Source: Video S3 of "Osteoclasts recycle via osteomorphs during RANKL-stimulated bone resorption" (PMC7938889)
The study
The authors use intravital two-photon microscopy through the tibia of anaesthetised mice to follow osteoclasts, the multinucleated cells that resorb bone, and test how RANKL signalling affects them. The mice are irradiated and given mixed bone marrow from two donors: Lysm-Cre tdTomato (LYSM, myeloid cells, red) and Blimp-1-Egfp Rag1-/- (BLIMP1, green). Osteoclasts built from precursors of both donors carry both colours, and overlap looks yellow.

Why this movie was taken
It films neighbouring osteoclasts before and after soluble RANKL (sRANKL), the main osteoclast-activating signal, is given; labels read 'Pre-sRANKL' and 'sRANKL'. One field is replayed in several sequences: maximum intensity projection, individual cells filled with flat false colours for tracking, computer-traced cell processes (yellow lines), then a single optical section and a cropped, rotating 3D view. Some sequences show the red channel only. The false colours are not markers. Clock in hh:mm:ss, running to nearly 2 h; scale bar 30 µm.

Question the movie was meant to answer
Does giving sRANKL change the shape, processes, position or contacts of osteoclasts in living bone, and if so how and when?

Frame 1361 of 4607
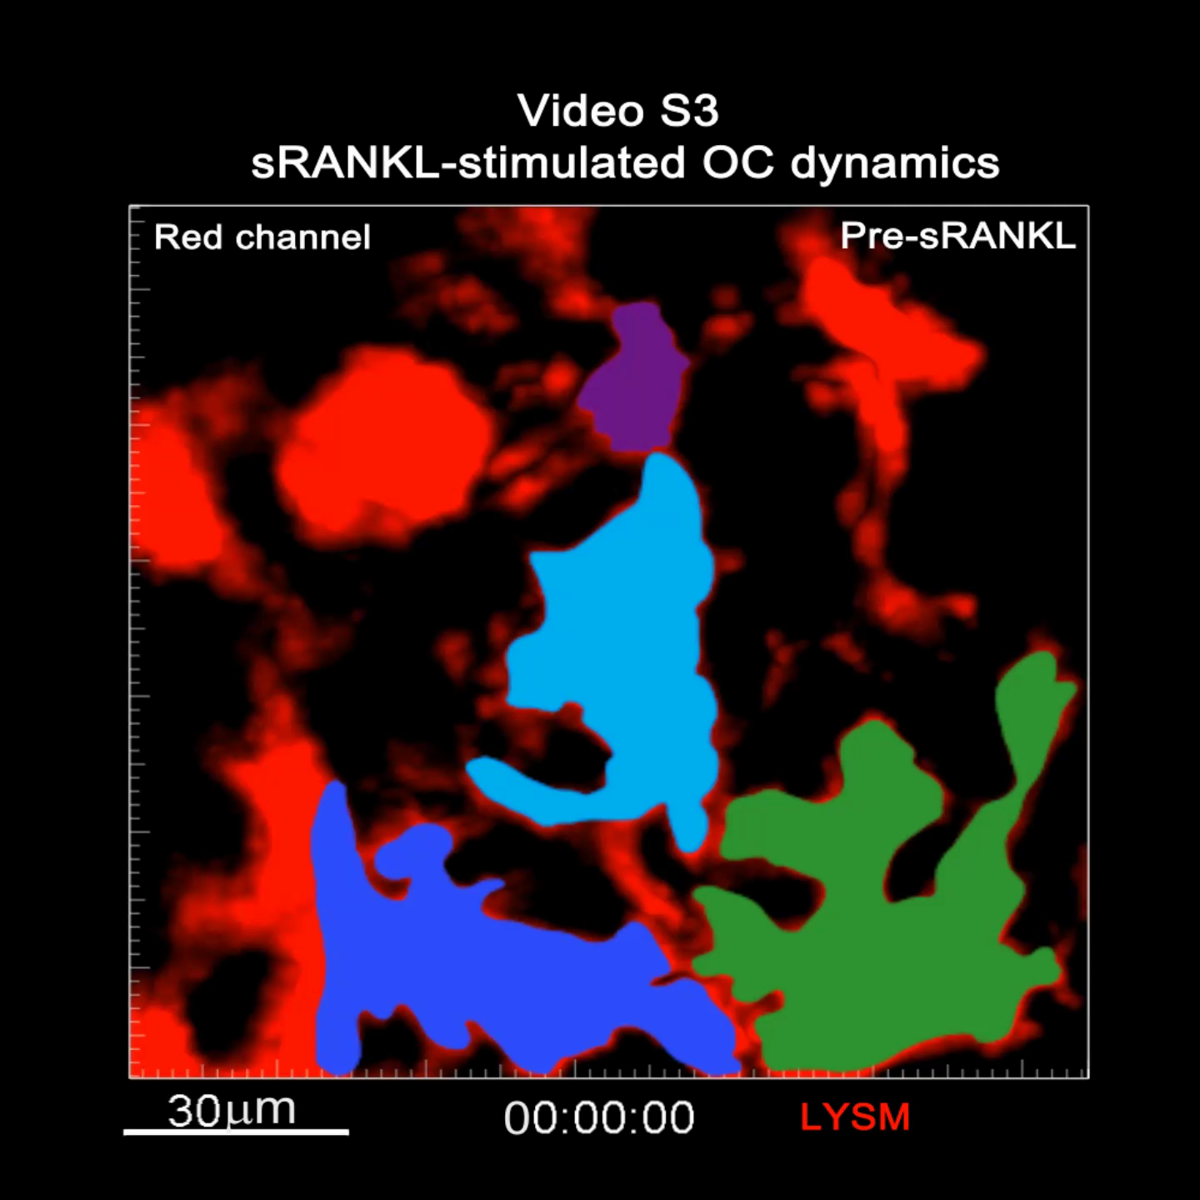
Osteoclasts are multinucleated cells built by fusion of myeloid precursors. They settle on the inner bone surface, seal off a patch of it, and dissolve it with acid and proteases such as cathepsin K. RANKL, supplied in bone largely by osteocytes and other stromal cells, acts through RANK to drive their formation, activity and survival. The experiment asks whether an added pulse of sRANKL reshapes established osteoclasts or alters their contacts within about two hours.

At time zero, before sRANKL, the cells have only the marrow's own signals. LYSM-driven tdTomato marks the myeloid lineage, and four cells are filled in for tracking. Three are large, about 50–60 µm long, as expected for multinucleated cells, though no nuclei are visible. Two of these are broad with blunt lobes and arms; the third is elongated, with a curved arm. The fourth, only about 20 µm long, is compact and could be a smaller osteoclast or a precursor.

The cells already lie close together. LYSM-positive strands run from the elongated cell toward the gap between its two branched neighbours, suggesting a pre-existing network. Whether these are touching processes, cytoplasmic bridges or overlap in depth cannot be told from one projected frame, nor can movement. With BLIMP1 not shown, mixed donor origin cannot be judged here either.

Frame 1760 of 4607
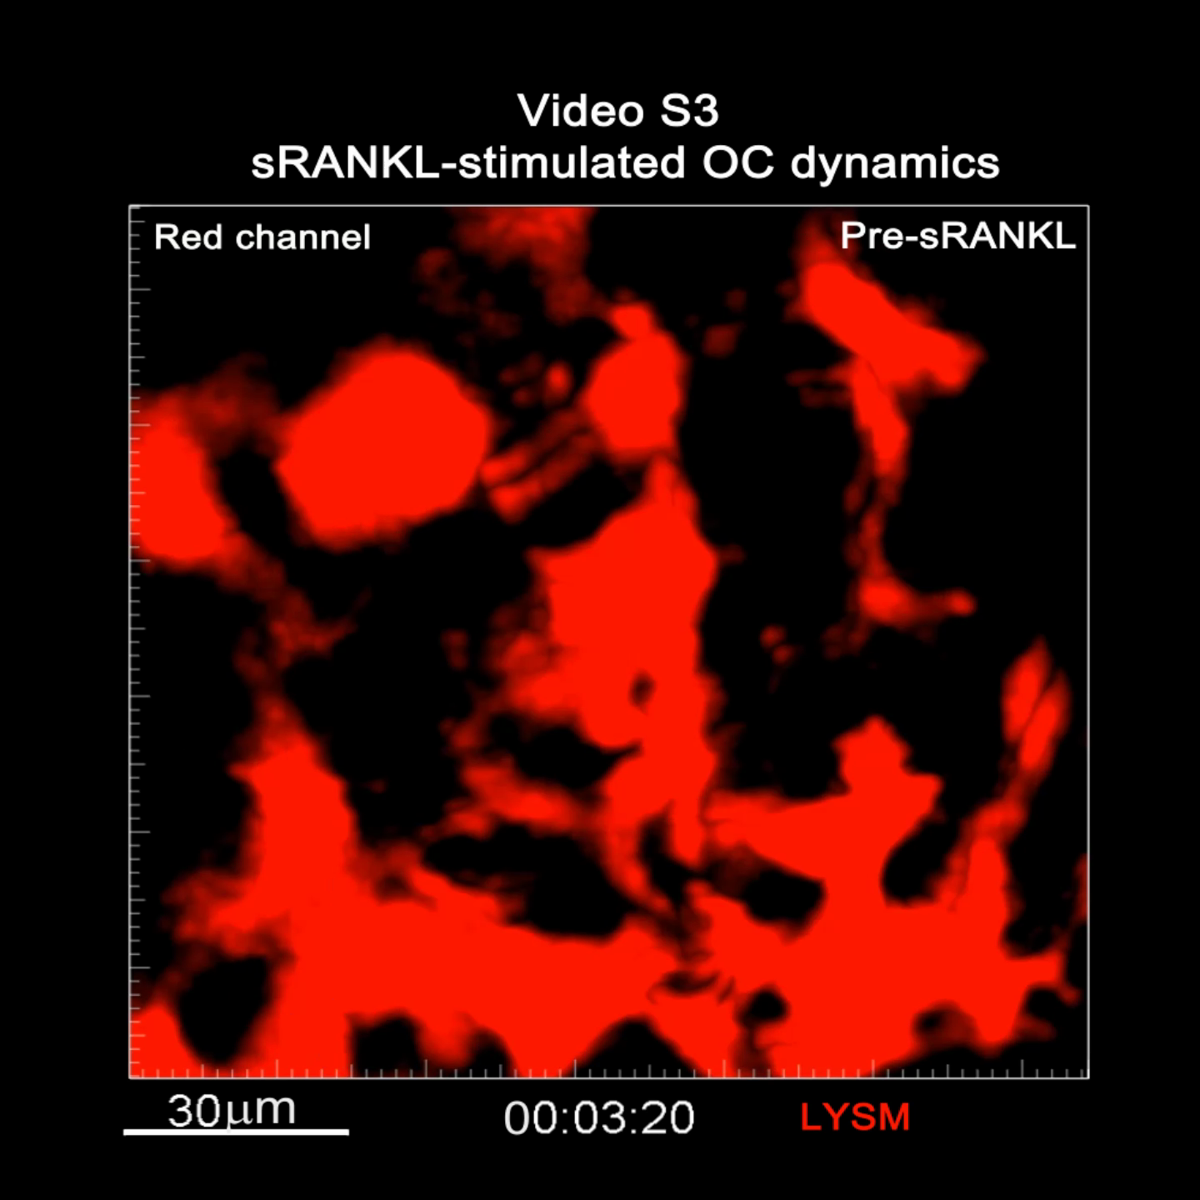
Two neighbouring osteoclasts, the elongated cell and the branched one beside it, tighten a contact they already have, before any sRANKL is given. At time zero a dim LYSM-positive link already runs from the elongated cell's lower tip to its neighbour's arm. The link is still a weak seam at 2:20, although the authors mark fusion at 2:40 by filling both as one cell. Only by 3:20 has it begun to brighten and widen. The shared fill is therefore the authors' judgement, not a bridge seen opening at that moment. Surrounding myeloid cells barely move, so tissue drift is unlikely to explain the brightening.

A narrow cytoplasmic bridge could look like this, as could two closely pressed membranes. Both cells carry tdTomato, so this channel cannot show cytoplasm mixing. In culture, multinucleated osteoclasts make long processes and unstable links, and partners can stay in contact for minutes to about an hour before their membranes merge in under a minute (PMC7554939). Probably similar contact-making works here, under endogenous RANKL.

The strand noted earlier now looks like the elongated cell's own process, directed toward both neighbours.

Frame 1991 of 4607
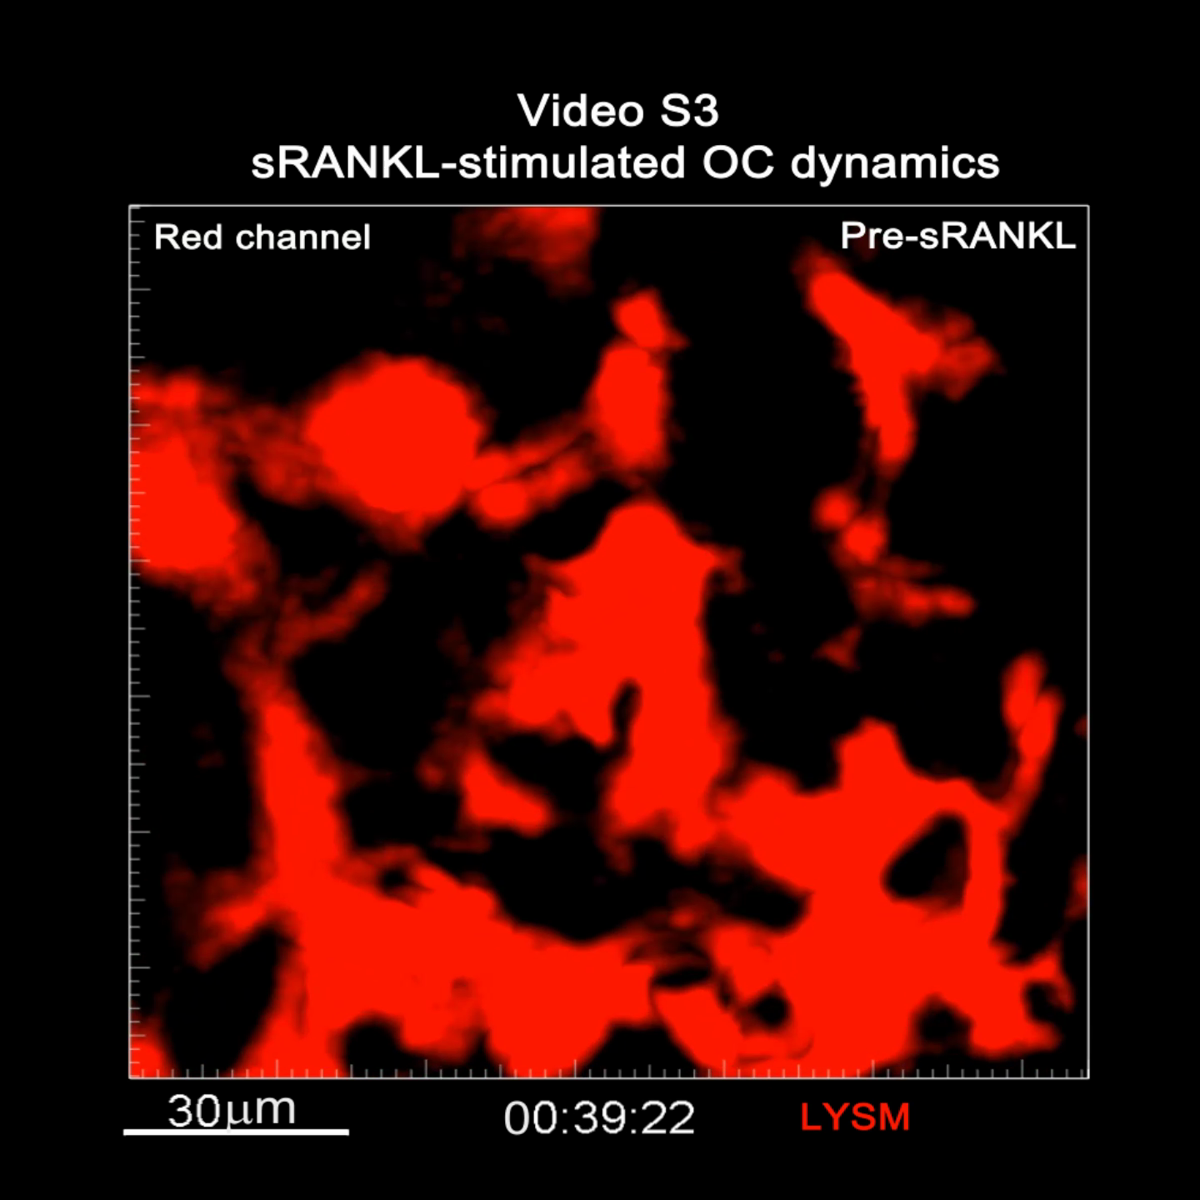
Under the marrow's own signals, the osteoclasts keep their bodies in place and rework their processes, each contact on its own schedule. The elongated cell soon loses its link to the compact cell above: a LYSM-positive neck about 3 µm wide at 3:20 has broken by about 6 min, and the freed end is rounded by about 27 min. Its strands toward the left-hand branched neighbour also thin and break, leaving a separate LYSM-positive piece that could be a shed fragment, a small cell, or a process still joined out of view.

Meanwhile the right-hand branched cell closes an arm onto an adjacent process between about 21 and 27 min, enclosing a gap that is still there at 39 min. Actin turnover probably drives these changes, while adhesion to bone holds the bodies still.

The elongated cell's junction with its right-hand neighbour goes the other way. LYSM signal fills the earlier seam by 4:40 and the junction then stays mostly 7–10 µm wide, apart from thinning to about 3 µm near 31 min. Lasting contact is supported and fusion remains unproven. Contacts are therefore gained and lost without added sRANKL, the baseline against which any response must be judged.

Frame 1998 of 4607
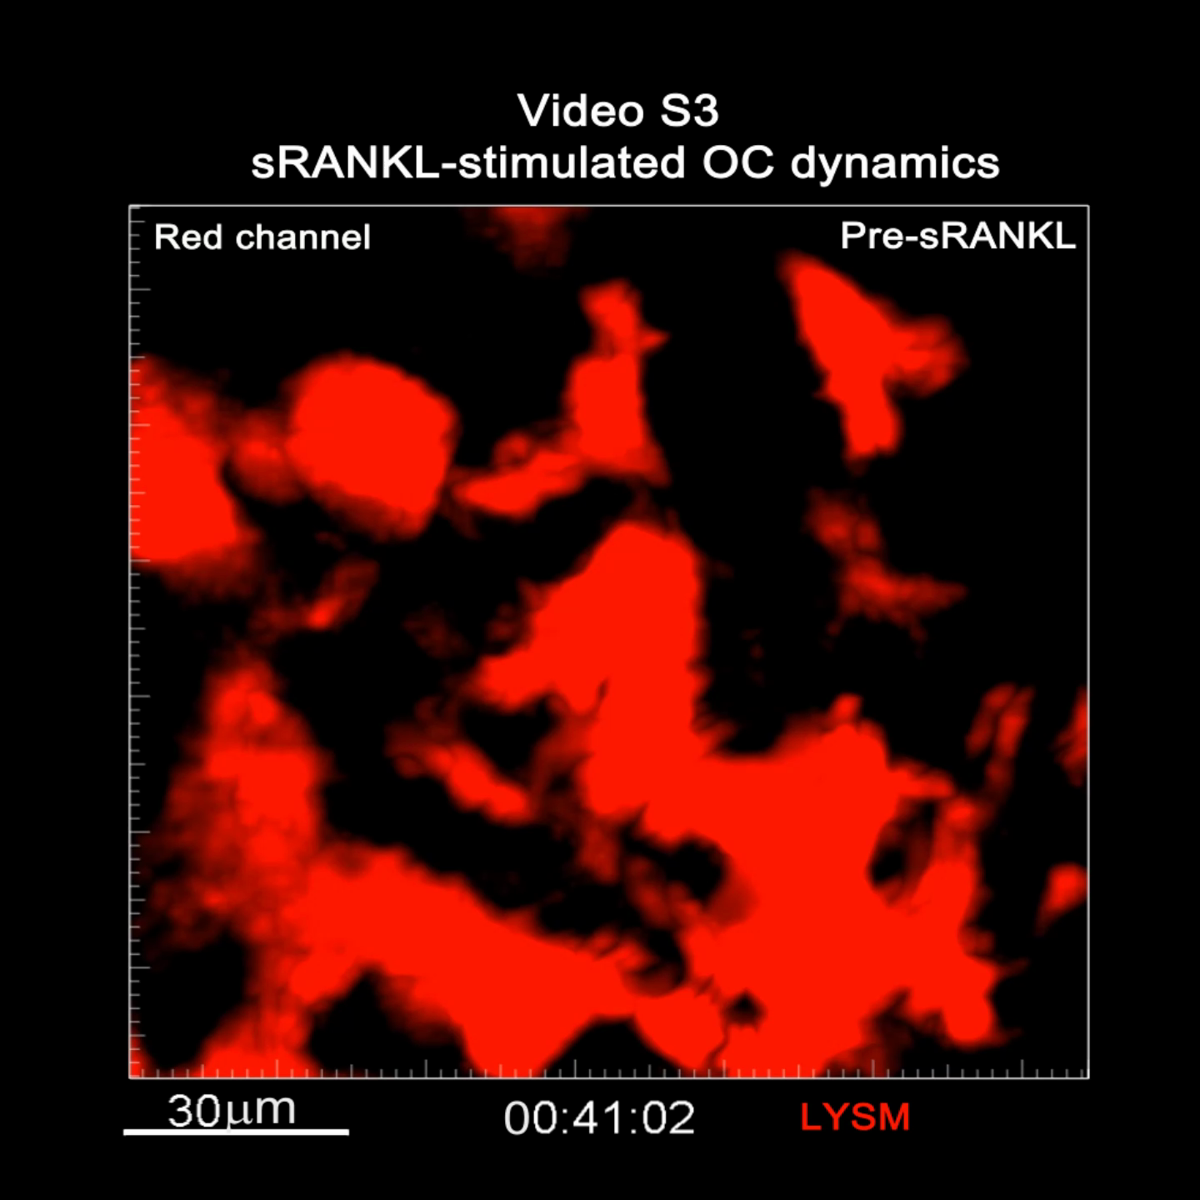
The contact between the elongated osteoclast and its right-hand neighbour now looks broader, about 13 µm across instead of 8–9 µm at 39 min, and LYSM signal fills it. This makes a wide junction more likely, but fusion is still unproven because both cells carry tdTomato.

Active remodelling is probably not the whole cause. In only 100 seconds, and in a single step, cells across the field shift the same way by about 3 µm, while the left-hand branched cell's upper arm and several thin strands dim or vanish. Marrow movement or a change in imaged depth would explain this better than simultaneous migration or retraction, and could also reveal a part of the junction previously out of view.

The right-hand cell's closed loop likewise thins and seems to open at its upper corner, which may be real retraction or the same depth change. The label still reads pre-sRANKL, so none of this is a response to added sRANKL.

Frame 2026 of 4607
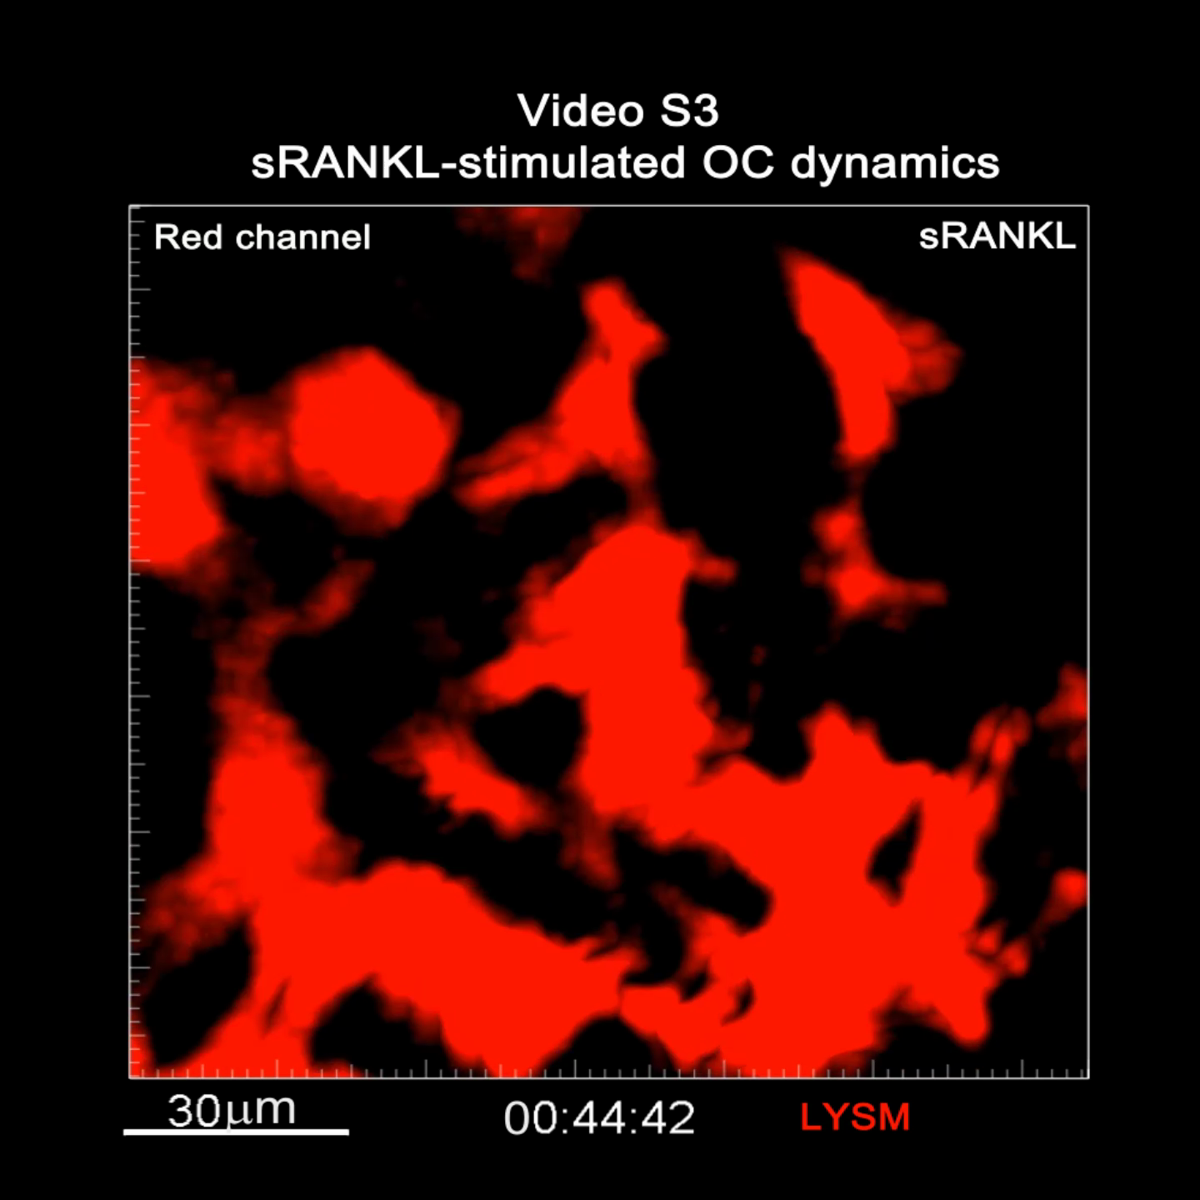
The osteoclasts are now in the sRANKL period, which begins between 41:02 and 42:02, but they show no clear response in its first few minutes. RANKL can act this fast in principle: in cultured osteoclasts, RANK signals through TRAF6 and Src to actin within minutes. When the ligand reaches these cells is unknown.

The largest change is already complete at 42:02. The right-hand cell's loop is again thick and closed, and the left-hand cell's upper arm regains LYSM signal. Their simultaneous recovery makes the loop's earlier opening look like a depth change rather than retraction.

Afterwards the bodies hold position and the elongated cell keeps its broad junction with its right-hand neighbour. Finer contacts vary: a thin strand again links the elongated cell to the compact cell above, while strands between the two branched cells thin and partly separate. This resembles the baseline remodelling, so attributing it to sRANKL would be premature.

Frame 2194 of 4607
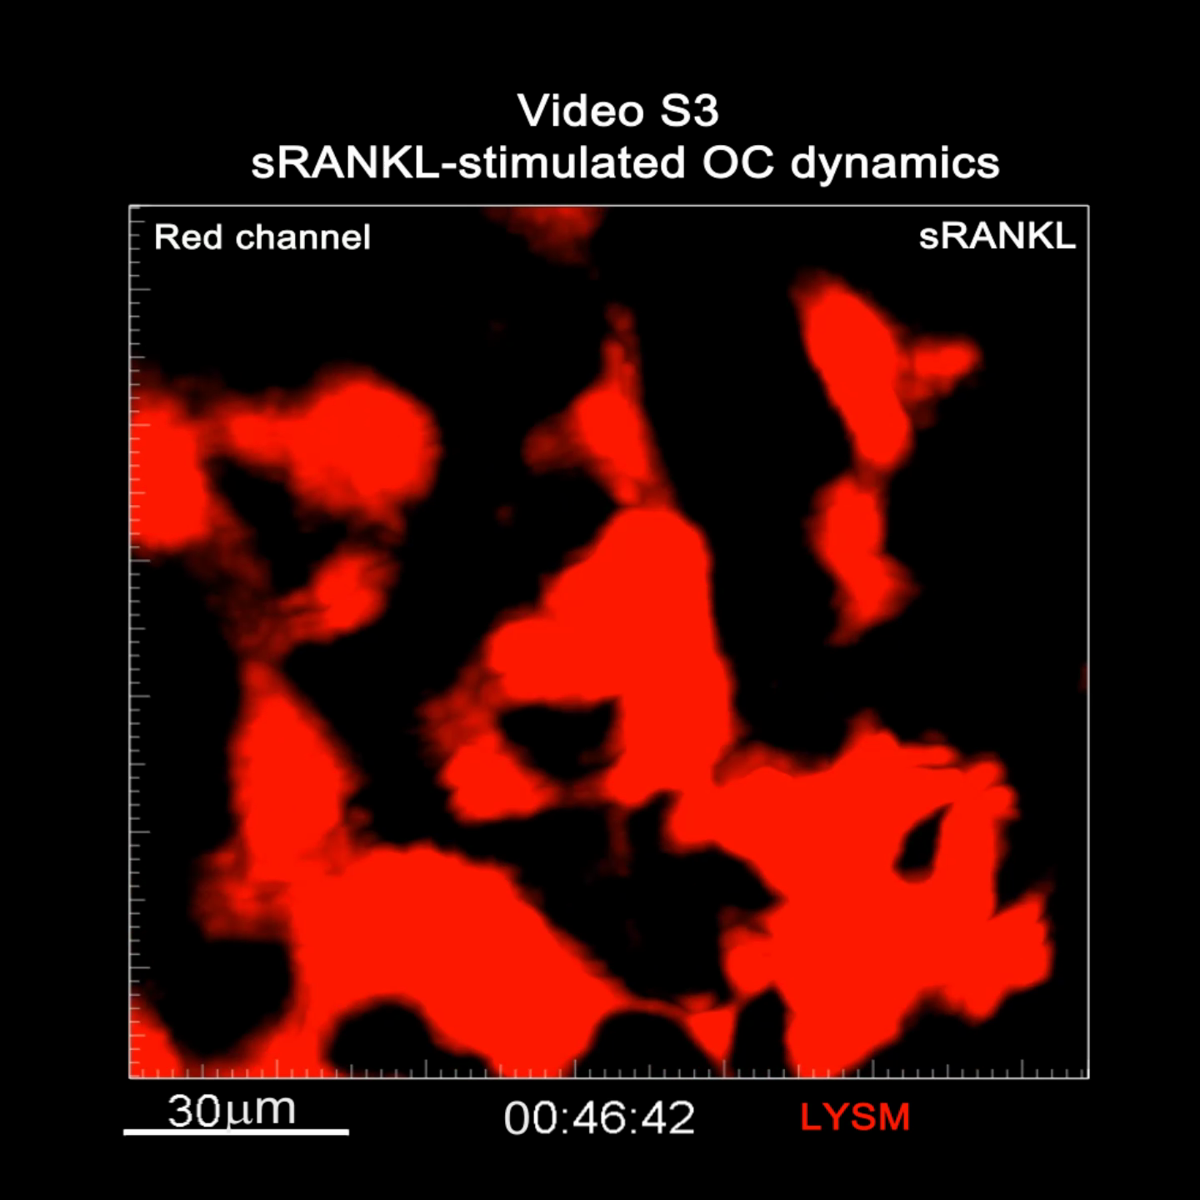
The elongated and compact osteoclasts appear in close contact about five minutes into the sRANKL period, but the change comes in one step shared by the whole field. At 44:42 only a dim strand linked them; by 46:42 a partly dim LYSM-positive neck about 5 µm wide ties the elongated cell's rounded end to the compact cell's tapering base. In the same step the field shifts by about 2.4 µm, an unconnected myeloid cell gains a lower lobe, the compact cell's side process shortens and fine strands fade. A changed depth or tissue position could therefore have brought this contact into view, so the speed of the approach cannot be read here.

The authors mark fusion by filling these two cells and the right-hand neighbour as one. LYSM signal supports contacts along that chain, but the upper join is narrow and the lower junction narrows a little too, so shared cytoplasm is unproven. RANKL could promote such contact through actin remodelling, yet contacts also formed and broke before treatment.

The separate LYSM-positive piece now nearly meets the elongated cell at both ends, favouring a process partly out of view. Between the branched cells, contact thins to a thread and a small isolated piece, so links are not increasing everywhere.

